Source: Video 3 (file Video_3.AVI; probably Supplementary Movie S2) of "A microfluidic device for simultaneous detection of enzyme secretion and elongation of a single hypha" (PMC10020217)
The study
The authors build a PDMS microfluidic device that traps single conidia of the filamentous fungus Trichoderma reesei and guides each hypha into its own channel under perfused medium, to follow growth, morphology and cellulase production.

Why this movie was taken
It tests whether the device is useful for watching processes inside hyphae. The strain is QM9414 expressing the histone H2B fused to AcGFP1, so green marks nuclei; the grey image is bright field. It is a single merged view, and the matching legend says it was filmed at the septum. There are 15 frames, about 10 s apart, with a printed clock running from 0 to 2 min 20 s. Scale bar 10 µm. The legend gives a 7.5 µm channel, but the view looks wider, so channel width is unsure.

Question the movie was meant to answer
What do the nuclei do over time in the region of the septum, and does their position or shape change?

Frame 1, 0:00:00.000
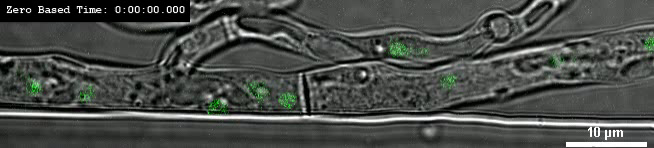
The system is a multinucleate hypha of *Trichoderma reesei*, a walled tube whose nuclei share cytoplasm within each compartment. In filamentous ascomycetes, cross-walls called septa usually keep a central pore, so cytoplasm, organelles and sometimes nuclei can pass between compartments; Woronin bodies can plug the pore after injury. Microtubules, motors and bulk cytoplasmic flow position the nuclei, and growth at the tip drives much of that flow. H2B-AcGFP1 sits in chromatin, so it reports where each nucleus is and how its chromatin is spread. The movie asks whether nuclei near a septum move, deform or cross it within about two minutes.

At the start, a complete-looking septum spans the main hypha, which is roughly 5 to 6 µm wide; its pore is not resolved. Nuclei are unevenly placed: three lie within about 11 µm on one side, the closest almost against the septum, while the nearest on the other side is about 18 µm away. A narrower neighbouring hypha, possibly a branch, holds its own nucleus. Most nuclei are compact and about 2 to 3 µm across, as in interphase. One near the septum has a crescent of chromatin around a paler area, perhaps the nucleolus or a pressing vacuole. Granules and vacuoles crowd the cytoplasm. One frame cannot show flow or growth direction.

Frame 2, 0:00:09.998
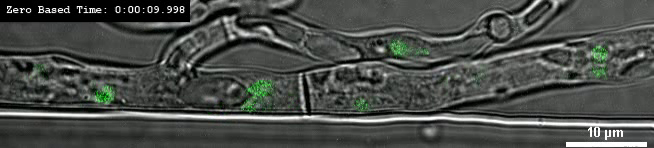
Nuclei in the main hypha are being moved several micrometres within 10 s, and the cytoplasm rearranges around them, so the contents are highly mobile while the septum and walls hold still. The nucleus that lay almost against the septum is gone. Two H2B-labelled masses now crowd together about 6 µm back, at the leading end of a large oval vacuole roughly 8.5 µm long. That end was already faintly outlined in nearly the same place, so the vacuole has sharpened into view rather than arrived. Across the septum, the nearest nucleus is now about 7 µm away instead of 18.

Visible nuclei fall from five to four on the first side and rise from three to four on the other, and several signals could be paired as moving forward. Bulk flow may have carried one nucleus through the pore, but no nucleus is caught in transit, and the vacuole end just behind shifts by no more than about 1 µm. A retreat from the septum on one side and an approach on the other would look similar, and focus changes can alter the count. The neighbouring hypha's nucleus barely moves, arguing against stage drift and suggesting that transport is local to the main hypha.

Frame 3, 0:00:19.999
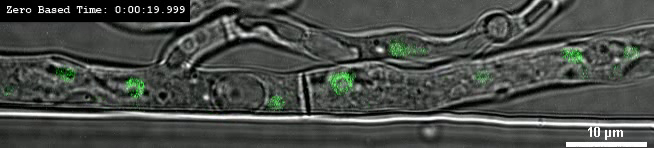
The cytoplasm on the vacuole side of the septum is now moving as one mass toward the cross-wall. Three H2B-marked nuclei and the large vacuole can all be matched to positions about 3 to 4 µm closer, roughly 0.35 µm/s, while the septum and the neighbouring hypha's nucleus stay put. Such shared displacement favours pressure-driven bulk flow over motors pulling nuclei singly. It shows that the contents near the septum can move toward it, though it cannot settle what happened in the previous 10 s. The vacuole's rear advances more than its front, so it shortens from about 8.5 to 6.5 µm and rounds up, or turns, as it travels.

Of the two nuclei beside the vacuole, only one remains there, about 3.5 µm from the septum. A bright nucleus now sits about 4.5 µm beyond the septum, its chromatin ringing a pale centre, probably the nucleolus. One nucleus may have squeezed through the pore, since flow speeds up at a constriction, but the passage itself was not captured. The dimmer nucleus previously beyond the septum could instead have moved back and come into focus.

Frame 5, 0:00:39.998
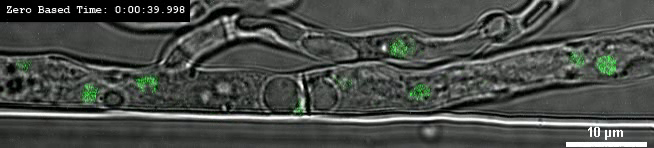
The large vacuole overtakes the nucleus ahead of it, is pressed against the septum and is probably being forced through its pore. In the first 10 s it advances about 3.5 µm, ending almost against the cross-wall, while the nucleus moves only about 1 µm. By the next it has become a smaller sphere against the wall, and a second round vacuole, absent before, sits directly opposite. Their combined volume, roughly 80 µm³, matches the original, as expected if a deformable vacuole is passing through as a dumbbell. The pore and connecting neck are unresolved, so a separate vacuole arriving there remains possible.

The overtaken nucleus has not crossed: its chromatin is squeezed into the corner between vacuole, septum and side wall. The vacuole therefore seems to hold up a nucleus that would otherwise drift with the flow. Farther upstream, a nucleus and a small vacuole advance only about 1.5 µm in the last 10 s, so the large vacuole may be partly plugging the pore. Beyond the septum, the nearest nucleus first drifts slightly back toward the septum, and later identities are ambiguous, so flow is not uniformly forward.

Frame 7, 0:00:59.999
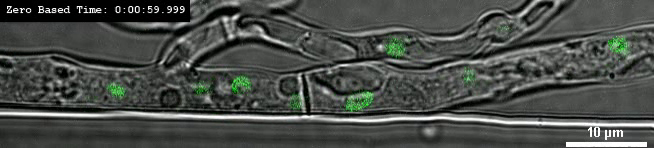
The main vacuole has largely moved across the septum, probably through its pore, as flow resumes in the main hypha. Within 10 s the upstream sphere shrinks from nearly 5 to under 3 µm, while the vacuole opposite expands into an oval roughly 7 µm long. The oval then stretches to about 9 µm as its leading end advances 3 µm, its tapered rear still close to the septum. This complementary change strengthens the passage interpretation, although the neck is still unseen and the downstream vacuole's newly granular look leaves fusion or overlap possible. The small upstream remnant stays put, perhaps pinched off.

Beyond the septum, a bright nucleus lies flattened between vacuole and side wall, then moves about 1.4 µm farther along it. It may be the dim nucleus already there, pushed into focus, or a new arrival. The corner nucleus stays trapped, perhaps outside the main stream.

A small upstream vacuole advances about 5 µm, then only 2 µm, so any plugging was brief or partial. Individual upstream nuclei cannot be followed reliably.

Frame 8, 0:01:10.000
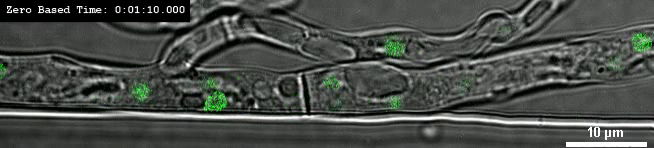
Forward flow continues through the main hypha and may have freed the nucleus trapped in the septal corner. Its H2B-AcGFP1 signal is gone, and a dim patch now lies about 3 µm beyond the septum, with no obvious signal there before. Passage through the pore is the simplest reading, probably with some squeezing of the chromatin, but again no nucleus is caught in transit, and a change of focus remains possible.

The large vacuole travels about 3.5 µm farther from the septum, and the nucleus beside it moves with it, dimmer and less flattened. Upstream and far-downstream nuclei can be matched to advances of about 3 µm, supporting bulk flow on both sides, while the neighbouring hypha's nucleus stays put. The vacuole remnant still sits at the septum, so it cannot be blocking flow completely.

Flow is not uniform, however: a large, bright nucleus lies against the side wall upstream. It may be the earlier ring-shaped nucleus displaced backward, or a dimmer one brought into focus.

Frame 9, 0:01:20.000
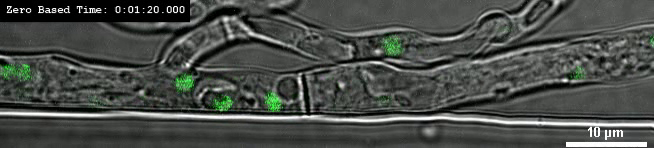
The upstream compartment is still delivering nuclei toward the septum, but they don't all seem to keep the same pace. The simplest pairing moves one nucleus about 5.5 µm and carries the bright wall-side nucleus about 7 µm, to roughly 4 µm from the septum. The nucleus now 10 µm away would be the dim one that lay beside it, lagging. If so, the bright nucleus's apparent backward position was temporary, but the two could have exchanged identity or focus. The lagging nucleus has lopsided chromatin against a vacuolar space, suggesting crowding or an off-centre nucleolus, not division.

Beyond the septum, the large vacuole loses its sharp outline but probably keeps moving. Its curved rear edge has advanced about 2 µm, to 7 µm from the septum, and the smooth area ahead reaches about 16 µm, as if it were stretching to roughly 9 µm while slipping partly out of focus. One nucleus near it has gone and the other leaves only a faint patch beneath it, with no clear match farther along, so their onward transport is unproven. The vacuole remnant remains at the septum while contents move behind it, which suggests it sits beside the main stream.

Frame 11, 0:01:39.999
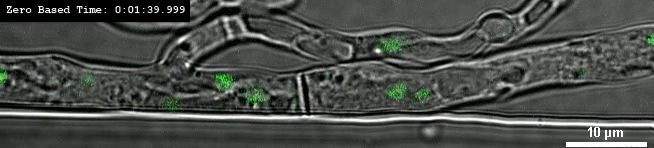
Flow toward and beyond the septum continues at roughly 0.4–0.5 µm/s, and another nucleus has probably crossed. In the first 10 s, the far-upstream pair advances about 4.5 µm while a nucleus appears about 6 µm beyond the septum. By the next, two nuclei lie about 11 and 14 µm beyond it, consistent with this nucleus and a fainter neighbour travelling together for about 5 µm. Refocusing of a nucleus already there remains an alternative for the first appearance. The large vacuole appears to travel with them: over the 20 s its rear edge shifts from about 7 to 16 µm beyond the septum, the same pace, although its outline is poor midway.

The nucleus closest to the septum briefly becomes dim and stretched, with a tail of chromatin beside the lingering vacuole, suggesting squeezing or shear near the pore. It then vanishes, leaving two nuclei within about 10 µm upstream instead of three; passage, retreat or defocus could explain this. The vacuole remnant also disappears, so its position was only temporary.

A far-downstream nucleus against the wall fades but hardly moves, perhaps held by slower peripheral flow or microtubule attachment.

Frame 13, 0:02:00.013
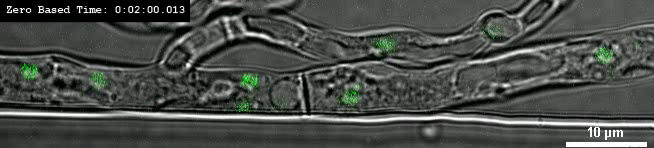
Transport toward the septum slows as another vacuole settles against it. The far-upstream nucleus now advances only about 1.6 to 2 µm per 10 s. The bright nucleus nearest the septum slows too, stepping about 2.5 µm and then under 1 µm; it is still about 7 µm from the cross-wall, and its paler-centred chromatin stays compact. Within the first 10 s a round vacuole, about 3.5 µm wide, appears against the cross-wall and then stays. It may be narrowing the pore entrance, as the earlier one seemed to do, though a wider drop in the pressure gradient would look similar.

A nucleus also appears about 4 µm beyond the septum and then drifts 1.7 µm onward. It may have crossed before the slowdown, but the dim signal beside the bright upstream nucleus could be the supposed traveller, pushed aside by the vacuole. The two nuclei seen farther downstream fade, so refocusing or backward movement remains possible.

Farther downstream, a vacuole about 12–13 µm long, probably the one that left the septum earlier, fills much of the hypha. Its rear edge creeps forward only about 1 µm per 10 s, so the slowdown reaches both sides. A thin line across it at the end could mean two vacuoles lie end to end.

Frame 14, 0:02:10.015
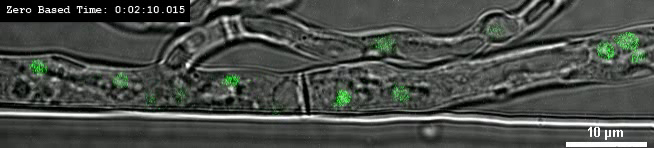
Transport through the main hypha has become uneven, with forward movement away from the septum but little net progress beside it. The far-upstream nucleus advances about 1.2 µm and the next probably 2.7 µm, yet the simplest match for the bright nucleus nearest the septal vacuole puts it about 2 µm backward, perhaps in a local eddy. A faint signal now sits in the corner beside that vacuole, perhaps the dim nucleus pushed forward about 4 µm.

Just beyond the septum, one nucleus has become two. The earlier one may have slipped back 1 µm while another came into focus, or it advanced about 6 µm and a new one crossed behind it. The persistent vacuole makes rapid passage less obvious but doesn't rule it out.

Farther downstream, the long vacuole's leading end advances about 3 µm, and three H2B-marked nuclei cluster ahead of it. Rounded and separate, they suggest crowding or refocusing of nearby dim nuclei; nothing indicates mitosis.

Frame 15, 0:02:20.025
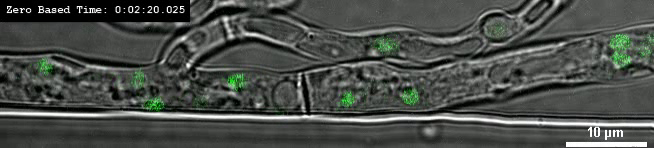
Transport past the septum is now slow but forward again, and no nucleus appears to cross in this interval. The two nuclei just beyond it advance about 0.5 and 1.3 µm, and the bright upstream one recovers about 0.7 µm, so its backward step was brief. Farther upstream, nuclei advance about 0.8 to 2.3 µm. The round vacuole still sits against the cross-wall, consistent with partial obstruction, although a weaker pressure gradient would also slow both sides.

A dim nucleus against the upstream side wall brightens with little displacement, probably by entering focus. Far downstream, two nuclei now lie side by side across the hypha, with fainter signals ahead. They probably rearranged as they drifted, since nothing indicates division, but identities are uncertain.

Overall, the movie shows rapid, uneven nuclear repositioning in the main hypha, with temporary flattening or stretching. The neighbouring hypha's nucleus stays put. Passage through the septal pore remains the likeliest explanation for several shifts, but was never caught directly.

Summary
The main *Trichoderma reesei* hypha carries nuclei and vacuoles in shared cytoplasm, which a septum narrows but does not appear to seal. H2B-AcGFP1 marks the chromatin. By 0:10 several nuclei have shifted by micrometres. By 0:20, three nuclei and a large vacuole advance together toward the septum at about 0.35 µm/s, which favours bulk flow over separate motor-driven movements. By 0:30 the vacuole overtakes the nucleus ahead of it, which stays trapped in the septal corner until about 1:00. By 0:40, vacuoles face each other across the septum. The upstream one shrinks while the downstream one enlarges, reaching about 9 µm long by 1:00, probably because vacuole contents pass through an unresolved pore. The enlarged vacuole can then be followed, less certainly around 1:30, down the hypha. Flow runs at about 0.4–0.5 µm/s until around 1:40. It then slows to roughly 0.05–0.25 µm/s for most nuclei, with brief backward movement near the septum, while another vacuole rests against it from about 1:50 to the end. The neighbouring hypha's nucleus drifts only about 1.6 µm overall, so the rapid transport is local to the main hypha.

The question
The movie answers this partly. Nuclear position clearly changes on both sides of the septum: compare 0:00 with 0:10, 0:10 with 0:20, and 1:10 with 1:20. Shape also appears to change temporarily: chromatin is squeezed into the septal corner at 0:40, flattened beside the vacuole near 1:00, and stretched near the septum around 1:30. Most nuclei otherwise stay compact, and nothing indicates mitosis. Focus and rotation make the shape changes less certain than the movements. Whether nuclei cross here is unresolved: disappearance from the corner and new signal beyond it by 1:10 suggest passage, but none is caught in the pore, and 10 s sampling leaves identities ambiguous. Crossing is plausible, because a companion movie from this study catches chromatin drawn into a thin strand across a septum. That movie, in a narrow channel, fits the septum legend better. This one may instead be the movie described as a nucleus impeded by a large vacuole, which matches 0:20–1:00.

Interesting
First, a vacuole several micrometres wide probably deforms through the septal pore (0:40–1:00): the two bodies at 0:40 together match its earlier volume, about 80 µm³. Vacuoles are reported to cross septa, yet pores in another *T. reesei* strain average only about 0.23 µm (PMC12069525), so the squeezing would be extreme or this pore is wider. I am moderately confident; fusion or two separate vacuoles could look similar. Vacuolar-membrane labelling with fast confocal z-stacks would reveal a connecting neck.

Second, vacuoles may act as temporary valves: one holds back a nucleus from 0:30 to 1:00, and flow slows while another rests against the septum (about 1:50–2:20). My confidence is moderate for the trapped nucleus but low for the slowdown, because a falling pressure gradient or a partial Woronin-body plug could do the same. Tracking flow while labelling vacuoles and HEX1, and changing medium osmolarity, could separate these.

Third, the neighbouring hypha's nucleus drifts slightly against the main flow, and faint H2B signal appears in its round swelling by 1:00, persists, and brightens at 2:00–2:20. The slow drift is fairly certain; nuclear entry into the swelling is a guess, as refocusing could explain it. Photoactivated H2B and z-stacks could test entry and any cytoplasmic connection.

